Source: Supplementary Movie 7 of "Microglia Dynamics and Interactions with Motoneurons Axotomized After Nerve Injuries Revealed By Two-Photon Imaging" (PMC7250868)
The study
The authors cut the sciatic nerve of adult mice on one side, later prepare living 350 µm spinal cord slices, and use two-photon time-lapse microscopy to watch microglia in the ventral horn, near motoneurons whose axons were cut and near uninjured ones.

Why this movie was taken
It is one of a set comparing microglia around motoneurons in sham-operated mice and at 7 and 10 days after nerve cut; this one is 7 days after the cut. The mouse is CX3CR1-GFP heterozygous: GFP marks microglia, shown here in white. Red is cholera toxin subunit b coupled to Alexa 555, injected into the lateral gastrocnemius muscle one week before the cut and carried back to its motoneurons; it appears as granules in the cell body and does not fill it evenly. Single panel; one volume (1.5 µm z-steps, typically about 45 µm deep) every 30 s, printed clock 0.00 to 14.50 min. Scale bar 10 µm.

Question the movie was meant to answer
How do microglia and their processes behave near motoneurons 7 days after their axons were cut, and what contact, if any, do they make with the cell bodies?

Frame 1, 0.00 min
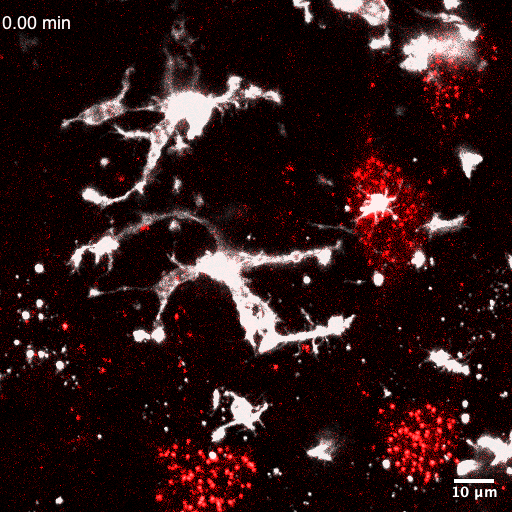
Microglia, the resident immune cells of the spinal cord, normally survey it by extending and retracting fine processes that sample neurons and synapses. Here the neighbouring motoneurons lost their axons seven days ago. Other work shows that such neurons release signals, notably CSF1, that make microglia proliferate, thicken and gather around their cell bodies. The movie asks how these responding cells move and touch those cell bodies. GFP reports the microglia, which keep one working Cx3cr1 copy. Cholera toxin, carried back along the axons before the cut, sits in granules, probably endosomes and lysosomes, marking the gastrocnemius motoneurons without outlining their membranes.

The microglia look consistent with a reactive state: two large cells carry a few stout processes instead of a fine, evenly branched arbor. Bulb-tipped arms are not proof of it, because the sham-operated cell filmed in the same series also carries them. The processes hold GFP-poor pockets, probably vacuoles, and end in knobs or short filopodia, so their tips are probably the exploring parts. One arm curves around a dark space that could hold an unlabelled cell. A small star-shaped microglial piece overlies one labelled motoneuron, possibly the end of a process reaching it from another depth, while the two lower labelled motoneurons are largely uncovered. Overlap could reflect depth rather than touch, and one frame cannot show motion. The scattered GFP-bright spheres may be microglial fragments, perhaps from slicing.

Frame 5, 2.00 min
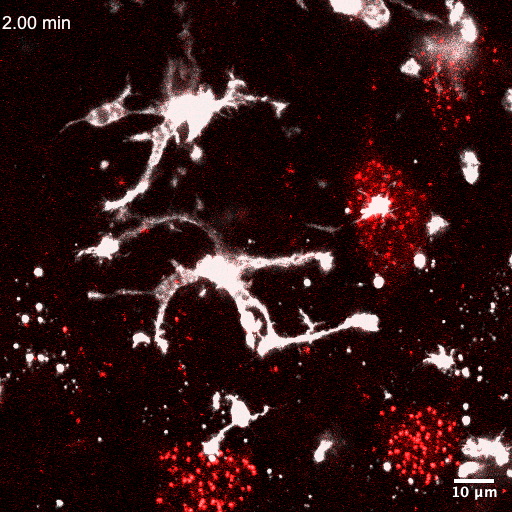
The microglia keep their cell bodies in place and remodel at the process ends, which fits the idea that the bulbous tips are the exploring parts. The lower large cell pushes one bulb outward about 6 µm in two minutes. Its shaft thins and loses most of its side filopodia, suggesting cytoplasm flows into the tip, probably driven by actin assembly there. Meanwhile the upper cell pulls back the knob of its lower arm by a few micrometres, so growth and withdrawal run in parallel rather than the whole cell migrating.

The small microglia above the lower-left motoneuron sends its bulb to that neuron's labelled edge, where it meets a GFP-bright sphere. This may be contact with the neuron, or an attempt to engulf the sphere. Microglial material beside the uppermost motoneuron largely withdraws or leaves the imaged depth, whereas the star-shaped piece over the central one stays put, only its spikes changing. The pockets in the lower cell's thick arm widen into a gap, consistent with vacuoles or with strands separating.

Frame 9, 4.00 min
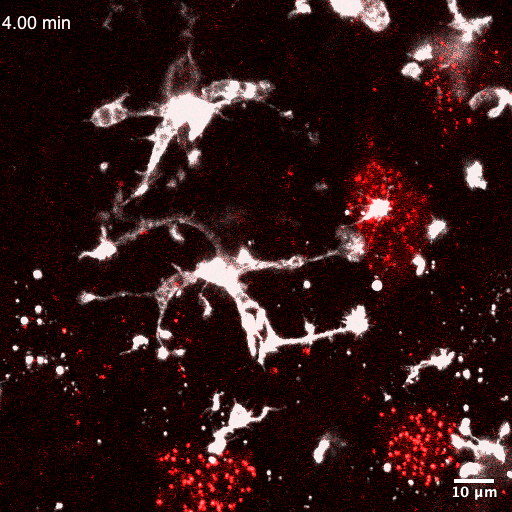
The lower large microglia makes its first clear approach to a labelled cell body. Its upper right arm creeps at first, then within about half a minute its knob opens into a broad, dim veil at the central motoneuron's edge, and by 4 min the tip lies roughly 8 µm farther out. The veil then holds there while the shaft thins behind it. Dimness fits a thin, probably actin-driven sheet spreading cytoplasm over a surface, though a depth difference could mimic contact. The shape also fits a phagocytic cup, which microglia are reported to form at motoneuron surfaces in the first week after nerve injury (PMC9265514), but no cargo can be seen entering it. A filopodium of the star-shaped piece reaches the veil's upper rim, so the other microglial process could be part of the target. The arm that grew earlier now shortens by 2 to 3 µm, its bulb turning spiky, so bulb advance is reversible probing.

The upper cell swells beside its soma, building a vacuole-filled lobe along its right arm, while its lower arm keeps withdrawing. Enclosed fluid or ingested material could fill those pockets.

Other microglia extend processes toward the lower-right motoneuron, one reaching its labelled edge, and new arms appear around the uppermost one. At the lower-left neuron, the bulb still abuts the sphere without visibly engulfing it.

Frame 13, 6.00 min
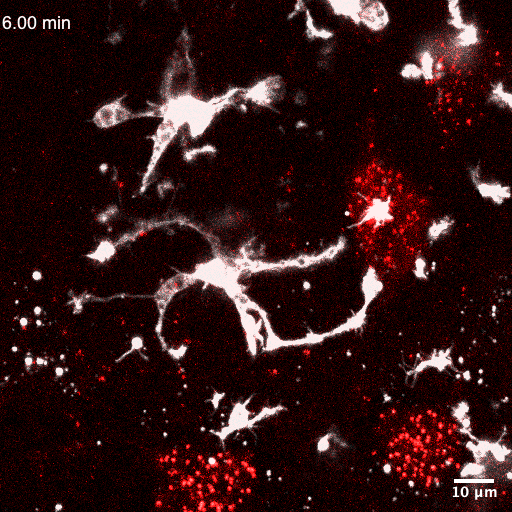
The lower large microglia swaps which arm probes the central motoneuron. Its dim veil shrinks over about a minute into a narrow tip that draws back from the labelled edge, while the shaft behind thickens. Cytoplasm probably flows back as the sheet's actin support is lost, so that apparent contact was brief. The spiky lower arm, which had been shortening, then turns sharply toward the same neuron and advances about 10 µm, mostly after 4.5 min. By 5.5 min its bulb covers a GFP-bright sphere, and by 6 min its tip meets the neuron's lower edge. The target could be the sphere, possibly for engulfment, or a signal from the neuron.

At the lower-left motoneuron, the small microglia withdraws its bulb and leaves its sphere behind, which weakens the engulfment idea there. The star-shaped piece persists, its filopodia changing within 30 s. The upper cell shifts its vacuole-filled lobe outward into an end bulb, while its lower arm stops withdrawing.

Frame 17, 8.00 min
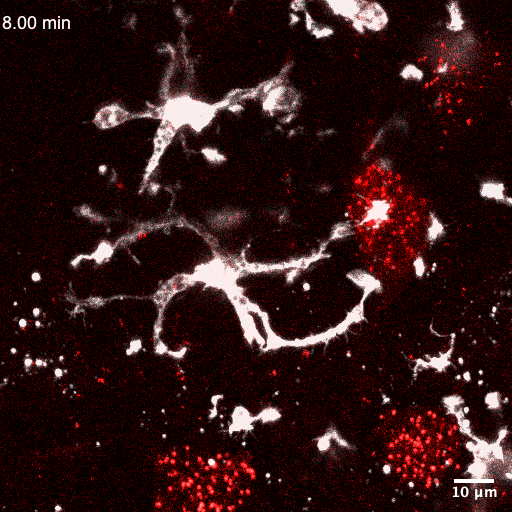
The lower large microglia renews its approach to the central motoneuron by branching rather than re-extending the same tip. Its upper right arm's old tip pulls back a few micrometres, while a bulge just behind it grows into a side branch. Between 7 and 8 min this branch advances about 8 µm and brings a new bulb to the neuron's labelled edge, leaving the old tip as a stub. Actin assembly and membrane were probably redirected to the new site by a persistent local cue. The bulb also nearly meets a filopodium of the star-shaped piece, so another microglia could be the target.

The lower arm halts at the neuron's lower edge, its bulb flattening into a hood that spreads sideways without engulfing the cell body. A dim process appears at the neuron's top, possibly along a dendrite.

The upper cell rounds its end bulb around GFP-poor space, resembling a phagocytic cup, though no cargo is identifiable. The small microglia withdraws its last point from the lower-left motoneuron, so interest there is waning.

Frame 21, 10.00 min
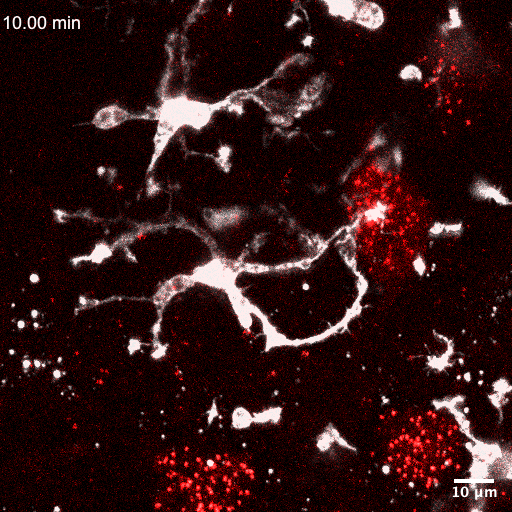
The lower large microglia now brings two of its own arms together at the central motoneuron, which may mean a local attractant there. Its lower arm opens its hood into a dim veil and climbs about 10 µm along the neuron's labelled edge, tracking that border without spreading over the cell body. It leaves the GFP-bright sphere behind in place, so it did not carry the sphere off; the sphere then fades away by 10 min, perhaps degraded or perhaps lost from the imaged depth. The upper right arm first condenses its bulb, then between 9.5 and 10 min sends out a thin tip that appears to reach the star-shaped piece. Microglia-to-microglia contact is therefore plausible, though projected depth could mimic it.

A further microglial cell body, a dim blur at 8 min, sharpens beside the lower cell and shows fine processes. It is probably entering the imaged depth as the slice shifts. Dim material beside the upper right shaft could be a new branch or one of this cell's processes, and the dim processes growing more prominent around the neuron's top may be entering in the same way.

In the thick lower arm, one strand detaches at its far end and becomes a stub, so the earlier gap was separating strands rather than a vacuole.

The upper cell opens its cup into a forked, web-like sheet. No cargo is visible, but unlabelled cargo would not be, so exploration and phagocytosis both remain open. The lower-right motoneuron's neighbour broadens its tip toward that cell's edge.

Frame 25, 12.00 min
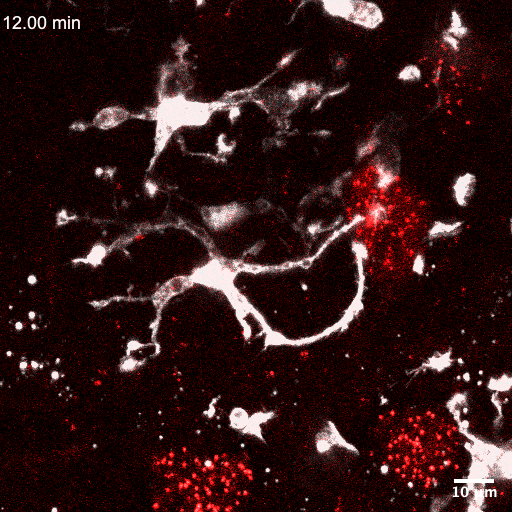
The lower large microglia breaks up the meeting of its two arms at the central motoneuron while keeping one arm there. The lower arm's dim veil still meets the upper arm at 11 min; a gap opens by 11.5 min, and by 12 min the veil has collapsed into a compact, bright knob drawn back 4 to 5 µm, probably as its actin support is lost and cytoplasm pools in the tip. Repulsion between processes normally spaces microglia, but after nerve injury it reportedly fades and processes overlap (PMC9265514), so self-avoidance is only one possible trigger. A strong shared attractant also looks less certain. The upper arm straightens and thickens, while its thin tip pulls back about 5 µm from beside the star-shaped piece to the labelled edge.

The star-shaped piece dims, more likely by leaving the imaged depth than by withdrawing: a GFP-bright sphere that no process touches has also faded, the tracer pattern in this motoneuron is changing, and the new microglial cell body has come fully into view. Microglial material at the neuron's top pushes several micrometres over the labelled region and brightens, and a dim looping process reaches its upper side, but part of this may be entering the volume. This is partial coverage in projection, not wrapping.

The upper cell pulls its upward arms back about 9 µm or more and sends slender tips out beyond its web, which persists. The lower-right motoneuron's neighbour curls its tip back from that cell's edge.

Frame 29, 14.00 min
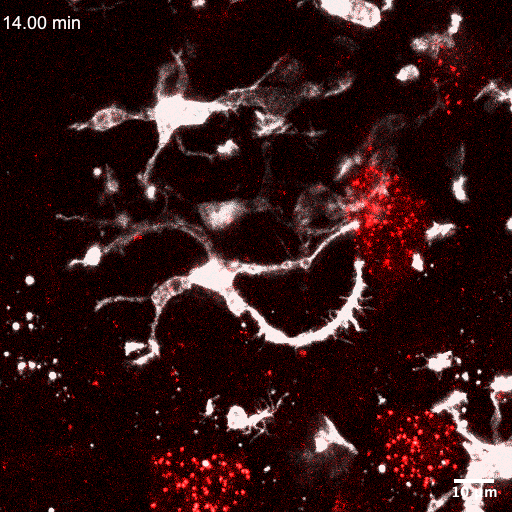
The lower large microglia keeps disengaging one arm from the central motoneuron while the other holds its labelled edge. The lower arm loses its knob and shortens about 4 µm, then, mostly after 13 min, its thickened bend sprouts a comb of filopodia. Exploration has probably moved from tip to shaft, with actin bundles pushing out membrane and cytoplasm returned from the tip. The detached strand's stub shrinks to a nub by 13 min, probably absorbed into this arm, and leaves a small GFP-bright sphere where its tip had been. That sphere is either a shed fragment, which would fit the origin guessed for the other spheres, or one the strand had been covering.

Dim material beside the upper arm rounds into a looped veil, and thin strands reach the neuron's edge by 14 min. The veil joins both this arm's shaft and the fine processes of the newly visible microglia, so its owner is uncertain. The star-shaped piece fades away together with an untouched sphere nearby, which supports a shift in depth. Material over the neuron merges, then dims and spreads into streaks, so coverage appears partial and its changes are not all motion.

Filopodia burst again from the small microglia above the lower-left motoneuron, as they did around 4.5 to 7 min, now mostly pointing away from that cell. The lower-right neuron's neighbour re-extends its curled tip about 4 µm along the labelled edge, and a veil spreads over the uppermost motoneuron. The upper cell widens its web and grows a spiky lobe beneath it.

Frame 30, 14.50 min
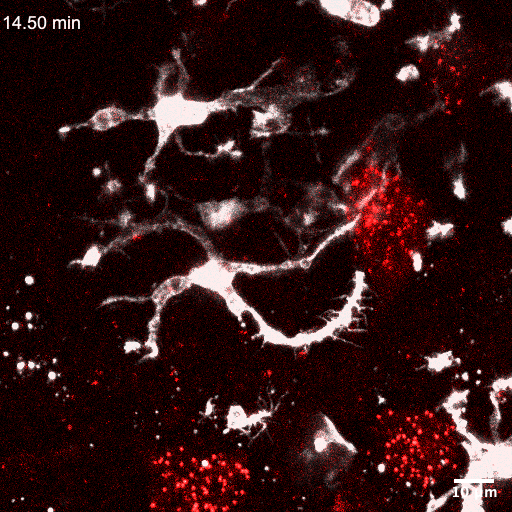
The lower large microglia carries its exchange of arms at the central motoneuron a step further. Its lower arm shortens another 3 µm or so, while the comb on its bend grows longer filopodia, which supports the idea that exploration has moved from tip to shaft. The upper arm's blunt end tapers and now lines up with a thin strand running roughly 10 µm across the labelled cell body. A streak already lay over that region at 14 min, so it more likely shifted into line at another depth, though rapid extension over the neuron's surface remains possible. The looped veil beside the arm breaks up around a small bright patch, and the material at the neuron's top stretches into a band along the upper edge.

The upper cell's spiky lobe rounds around a GFP-poor pocket, again without visible cargo. The lower-right neuron's neighbour retracts its tip about 2 µm, and the veil over the uppermost motoneuron narrows.

Over the movie, then, the two large microglia keep their somata in place and make repeated, reversible, partial contacts, matching the pattern of reaching, forming cups and retracting reported for the first week after nerve injury (PMC9265514). No labelled cell body is visibly engulfed, and the slow shift in depth leaves the late coverage of the central neuron uncertain.

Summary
Microglia survey spinal tissue by assembling actin at process ends and withdrawing it again. Here they do this with stout, bulb-tipped arms, a form probably promoted by signals from axotomized motoneurons. The two large microglia keep their somata in place while their arms change within minutes. The lower one spreads a dim, cup-like veil at the central motoneuron's edge by 4 min and withdraws it by 6 min, as another arm turns about 10 µm toward the same neuron and covers a GFP-bright sphere there. A new side branch reaches that edge at 8 min. The lower arm climbs on, leaving the sphere in place, and the two arms meet, in projection, from about 10 to 11 min. They are apart by 11.5 min, and by 12 min the lower arm has collapsed to a knob; at 14–14.5 min it shortens while filopodia sprout along its bend. The upper arm stays at the neuron's edge. The upper microglia builds and reshapes vacuole-filled lobes without visible cargo. Near the lower motoneurons, other microglia approach, withdraw and, on the right, return. The slice also shifts slowly in depth: the star-shaped piece and untouched spheres fade while another microglial cell body comes into view.

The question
The movie answers the question partly. Seven days after axotomy, microglia near labelled motoneurons are highly motile at their processes and appear to make repeated, reversible, partial contacts with cell bodies. The central motoneuron shows this best: veil at 4 min, branch and hood at 8 min, one arm held and one retreating at 12 and 14.50 min. The movie's caption calls such endings phagocytic cups at the motoneuron surface, and a review by the same group describes reaching, cup formation and retraction in the first week (PMC9265514). The shape fits, but uptake is not visible. The lower-left neuron loses its visitor by 8 min. No labelled cell body is visibly wrapped or engulfed.

True membrane contact remains unproven, because the tracer marks granules, projected depth can mimic touch, and the depth shift blurs the last minutes. The companion movies caution against reading injury from motion alone. In the sham movie, one bulb-tipped process stays over a labelled motoneuron for 15 min, its knobs opening and closing, and microglial outlines change as fast per 30 s (about 24% of their area, against 25% here). In the day 10 movie a microglia lies along the cell body and outlines change less (about 19%). With one field each, these are comparisons, not proof.

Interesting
1. Sister arms of one microglia meet, then one collapses while the other persists (10–14.50 min). They may repel each other or compete for actin and membrane; repulsion between microglial processes is reported to fade after nerve injury (PMC9265514), which favours the second. The event is fairly clear, the cause a guess. Test: ablate one arm by laser and watch the other, with an actin reporter.

2. Filopodia sprout along the lower arm's bend as its tip shortens (13–14.50 min), and from the small microglia above the lower-left motoneuron after it gives up its bulb (4.5–7 min) and again from about 13 min. Withdrawal may release actin and membrane for filopodia. In other work, filopodial surveillance goes with raised cAMP and lower P2Y12 signalling (PMC9265514). Two cells, one with an earlier bout of its own, are weak evidence for a shared signal. Test: image a cAMP sensor, or apply forskolin or P2Y12 blockers.

3. GFP-poor pockets persist in the upper cell's left bulb, and tracer-like specks overlie a vacuolated swelling of the lower cell. The authors' captions for companion movies describe phagosomes in activated microglia, some travelling to the cell body, so microglia here might take up fluid or motoneuron material. The pockets are clear; uptake is very uncertain, since similar specks lie still in the surrounding tissue and depth overlap could explain those on the cell. Test: single-plane imaging, dextran uptake, CD68 staining and tracer-free controls.

